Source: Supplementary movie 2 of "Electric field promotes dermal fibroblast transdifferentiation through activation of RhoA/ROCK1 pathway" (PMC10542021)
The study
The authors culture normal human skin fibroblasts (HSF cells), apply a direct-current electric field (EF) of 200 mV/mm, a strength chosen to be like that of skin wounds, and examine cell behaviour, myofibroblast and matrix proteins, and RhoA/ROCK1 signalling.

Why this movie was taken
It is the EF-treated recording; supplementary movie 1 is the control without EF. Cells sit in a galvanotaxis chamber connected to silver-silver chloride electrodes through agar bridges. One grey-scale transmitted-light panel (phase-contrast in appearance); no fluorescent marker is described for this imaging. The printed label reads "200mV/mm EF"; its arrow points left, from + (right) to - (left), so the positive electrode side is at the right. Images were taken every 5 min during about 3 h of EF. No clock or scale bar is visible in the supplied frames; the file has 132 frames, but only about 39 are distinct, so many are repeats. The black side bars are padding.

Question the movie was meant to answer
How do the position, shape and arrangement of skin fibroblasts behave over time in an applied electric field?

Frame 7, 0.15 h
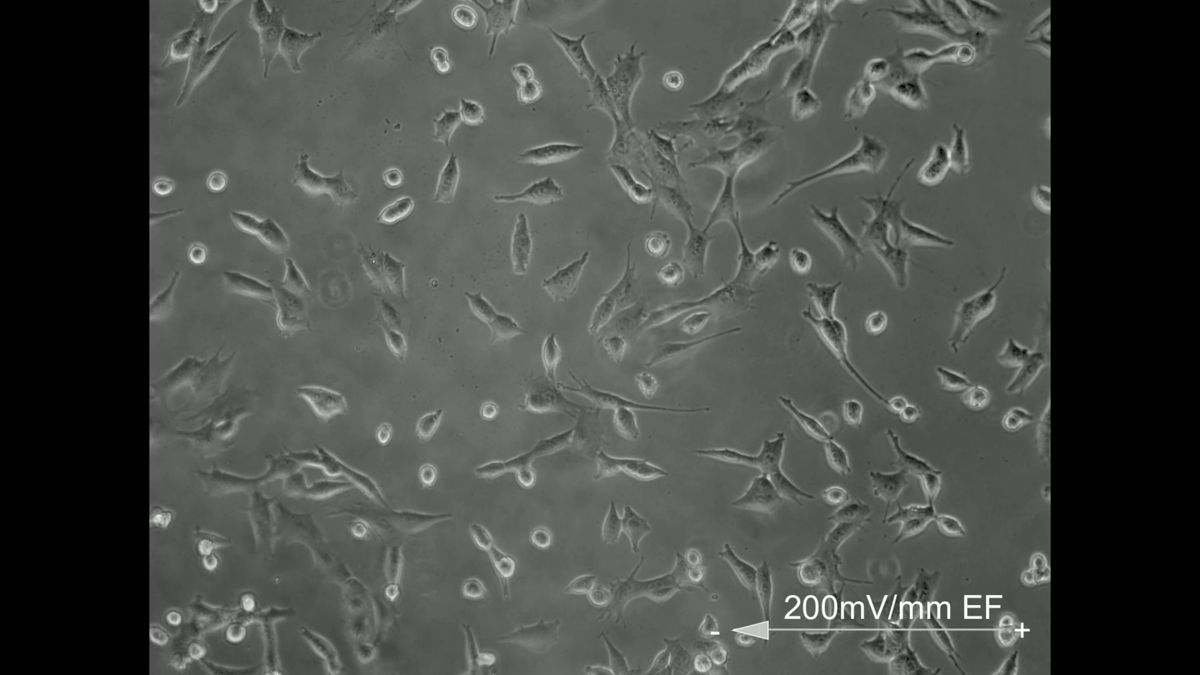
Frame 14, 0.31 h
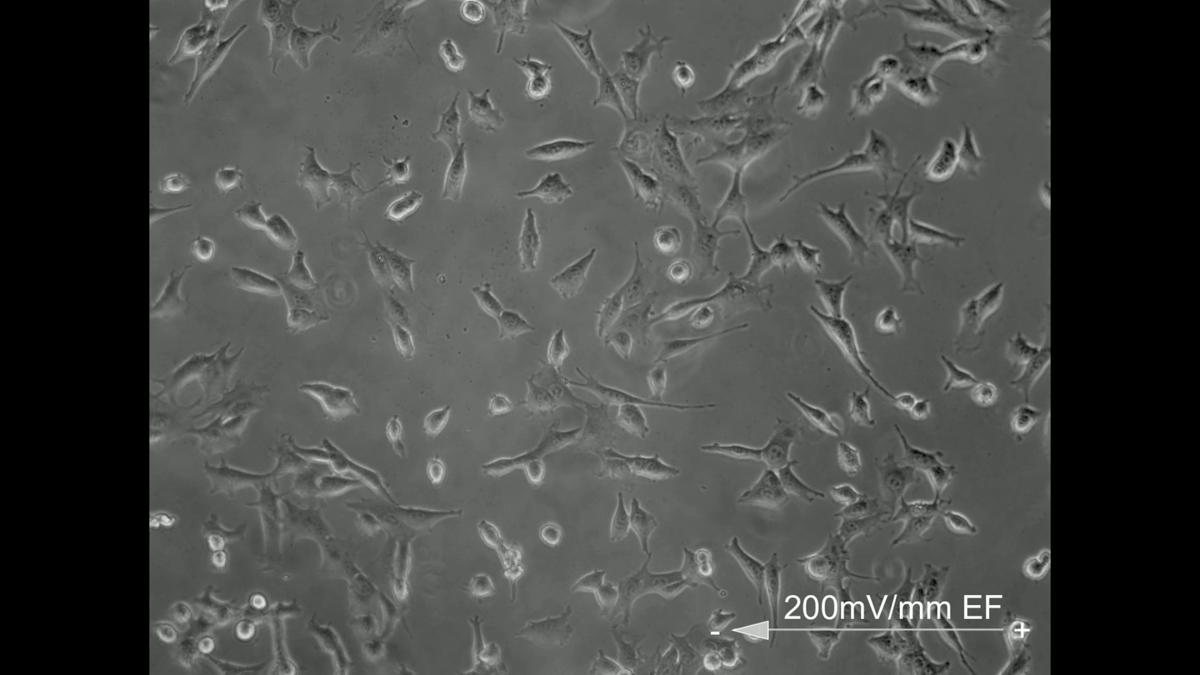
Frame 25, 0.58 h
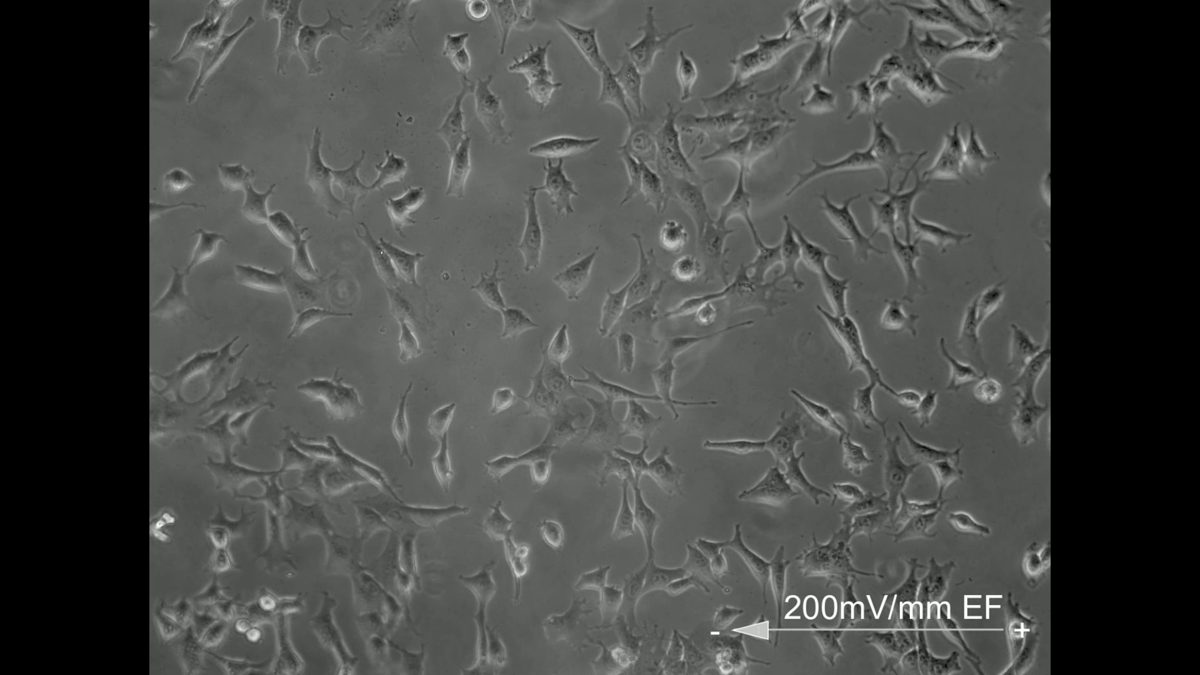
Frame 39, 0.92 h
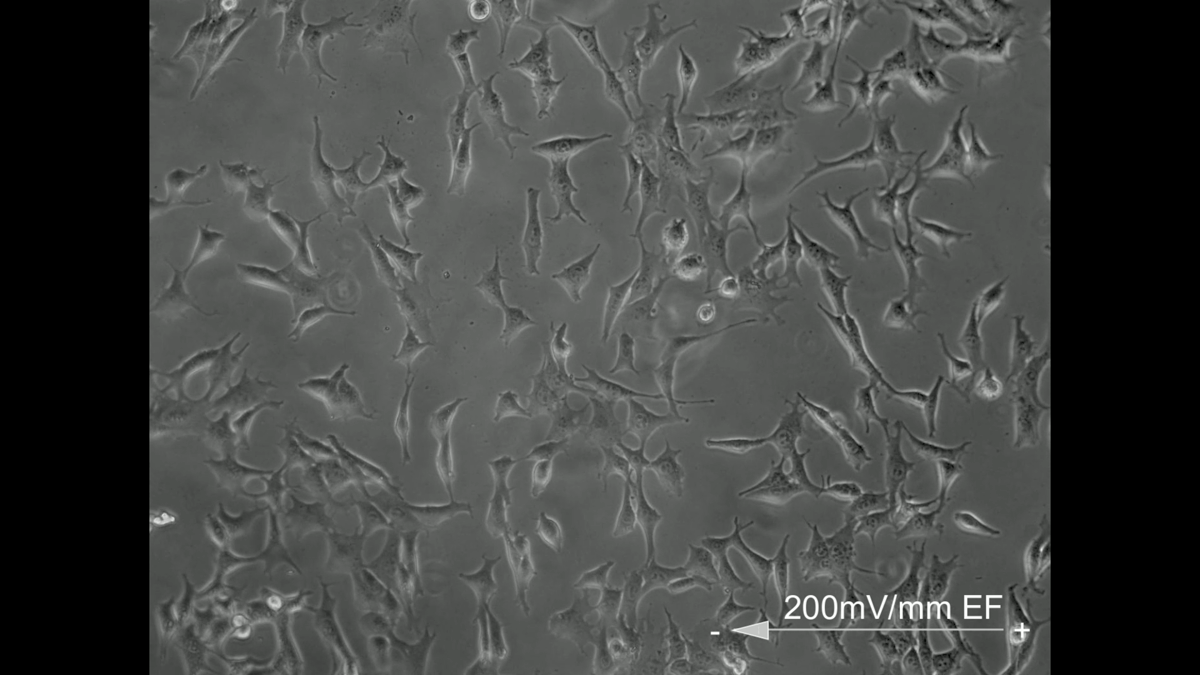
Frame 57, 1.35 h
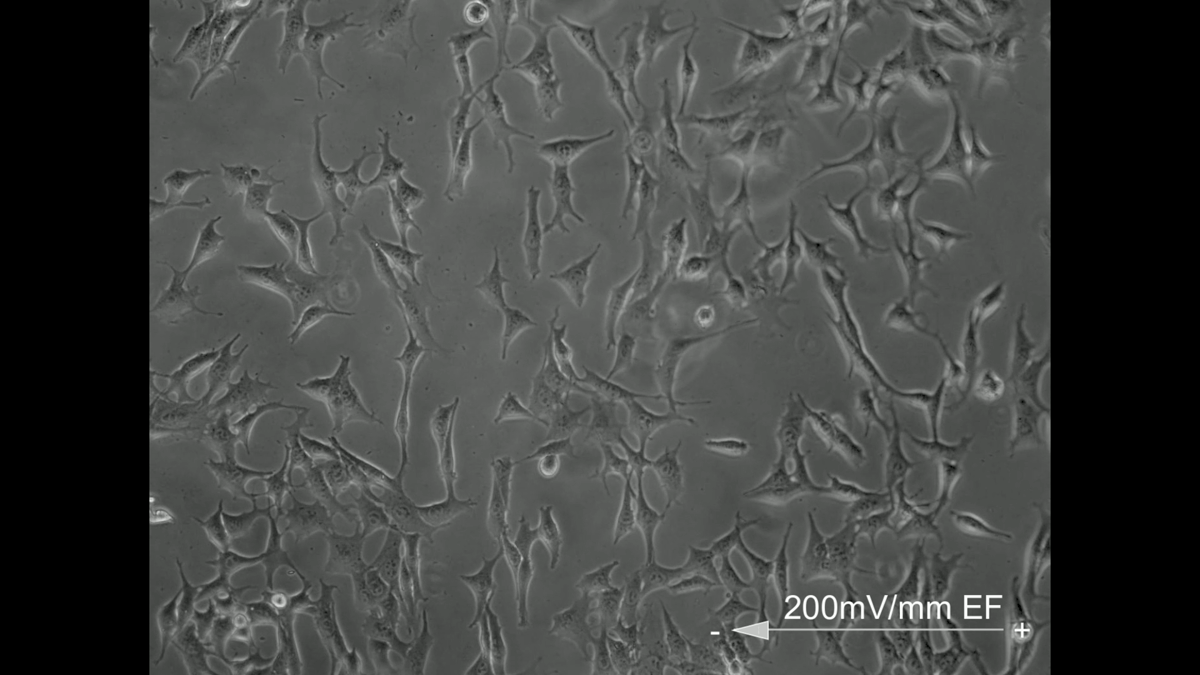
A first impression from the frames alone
A lone round fibroblast becomes an across-field spindle before it touches any neighbour. Seen: the cell is round and isolated at 0.24 h, pear-shaped at 0.31 h, a thin across-field spindle by about 0.41 h and longer at both ends by 0.58 h. Its upper tip meets the triangular cell only around 0.92-1.02 h, and its lower tip reaches the cluster around 1.2-1.3 h. Orientation therefore came before visible contact, which weakens the summary's suggestion that contact is needed and makes the column a possible consequence of alignment. Inference: the field may bias the first symmetry-breaking step of spreading, perhaps by letting protrusions survive at the two poles where the field-facing polarity is neutral. One cell cannot exclude chance or invisible matrix tracks.

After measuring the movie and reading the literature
Lone round fibroblast lengthens across the electric field
In an electric field, one round, isolated skin fibroblast stretched into a spindle at right angles to the field about half an hour before it visibly touched another cell, which fits the known habit of fibroblasts to lie across electric fields; too few other cells could be scored to show that the field sets the first direction of stretching.

The deciding test for the wider idea could not be completed. It needs many contact-free round cells with and without the field. Strict automated scoring gave an axis in only 3 of 14 EF cells (85, 81 and 0 degrees from the field; P = 0.23) and 3 of 12 control cells (6, 39 and 0 degrees). What follows is therefore firm for one cell and only suggestive for others.

The lone cell behaves as described. After a rigid image shift is removed, it is round until about 0.22 h, pear-shaped at 0.31 h with its axis already 81 degrees from the field, and a spindle at 87 degrees and AR 3 by 0.4-0.6 h. Its nearest neighbour then lies beside it, not ahead of its tips. The upper tip joins a triangular cell between 0.92 and 1.1 h and the lower tip joins the cluster by about 1.27 h. Contact was not needed to orient this cell. A matrix strand too fine for phase contrast cannot be excluded.

I also scored mixed, randomly rotated crops by eye and then decoded them. Five of five isolated EF cells with a clean bipolar axis lay at 59 degrees or more (P = 0.004; 0.015 without the focal cell). With four multipolar cells added, 7 of 9 exceeded 45 degrees (P = 0.019; 0.046 without the focal cell). Against this, blinding was incomplete, two of the five cells are neighbours, a first automated pass gave 4 of 7 across (P = 0.12), 2 of 3 control axes were across by eye, and cells near others were at least as aligned as isolated ones. So contact or crowding may still help the population. The one EF field turned clearly across (+0.11 to -0.36) and the one control field only to zero.

The best reading is ordinary perpendicular electro-alignment caught during re-spreading. Isolated 3T3 fibroblasts and human bronchial fibroblasts already show it at this strength. The source paper says cells became 'longitudinal', but none of its five figures plots cell angle or contact time. What is new is one before-contact time course. Survival of protrusions at neutral poles was not tested.

A separate caution: stuck specks move right and up with the cells during the first 0.6 h, as do the opening legs of the EF tracks in Fig. 2A. The reported migration may be largely drift. This is inference and does not affect cell angles.

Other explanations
1. Chance direction in this cell. FOR: automated tests not significant (P = 0.12, 0.23), 2 of 9 isolated cells below 45 deg, 2 of 3 control axes across by eye. AGAINST: by-eye scoring without the focal cell (P = 0.015 for 4, 0.046 for 8). About 20%.
2. Unseen matrix track, fine filopodium or old adhesion. FOR: it finally joins neighbours above and below; phase contrast cannot exclude fine strands. AGAINST: none visible; its axis was 83 deg away from the direction of its nearest neighbour. About 10%.
3. Medium flow or handling. FOR: uneven background and large drift while the first axes form. AGAINST: stuck debris shows a rigid shift that stops, while alignment continues to 3 h. Flow itself was not measured. About 5%.
4. Contact-guided alignment. FOR: cells near others were at least as aligned (-0.58 against -0.49). AGAINST for this cell: axis precedes tip contact by about 0.5 h. About 3% for the focal cell; open for the population.
5. Image artefact or lost identity. AGAINST: continuous drift-corrected track. Under 2%.

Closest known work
NEAREST: PMC3608730 (passages opened): isolated 3T3 fibroblasts in 2D align perpendicular to a 2.2 V/cm DC field. Same: fibroblasts, strength, axis, isolated cells. Differs: the passages describe cells already elongated, not the first axis of a round one. What is left as new: a before-contact time course of one round human skin fibroblast.
PMC10452584 (passages opened): human bronchial fibroblasts align perpendicular at 2-4 V/cm; ROCK inhibition lowers the orientation index. Differs: population index.
PMC2702840 (passages opened): osteoblast-like cells elongate and turn perpendicular at 5 V/cm; some were round at the start and hard to score. Differs: cell type, no contact timing.
PMC3739739 (passages opened): CL1-5 cancer cells align perpendicular within 2 h.
PMC12193095 (passages opened): model of neighbour alignment in galvanotaxis; treats perpendicular alignment as known.
PMC11231101 (passages opened): 3T3 electrotaxis; cites the bronchial result.
PMC2112998 (embryonic fibroblast orientation, 1984): not in the open collection, so not tested.

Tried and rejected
- Control as a test of first-axis bias: underpowered. Few round cells elongate and some divide or bleb; strict segmentation gave an axis in 3 of 12.
- Two automated trackers: both kept as evidence that does not reach significance. They lose most cells on contact; the first returned one object twice (removed); in the second, id 8 is multipolar with a 2.2 px gap.
- Drift as the cause of elongation: rejected, rigid and shared with stuck debris.
- Contact as the trigger in the focal cell: rejected by gaps. Not rejected for the population.
- Literature on first polarisation of rounded cells in DC fields: no direct match in a limited open-access search.
- Not possible here: replicate EF fields, very low density, reversed field, matrix imaging.

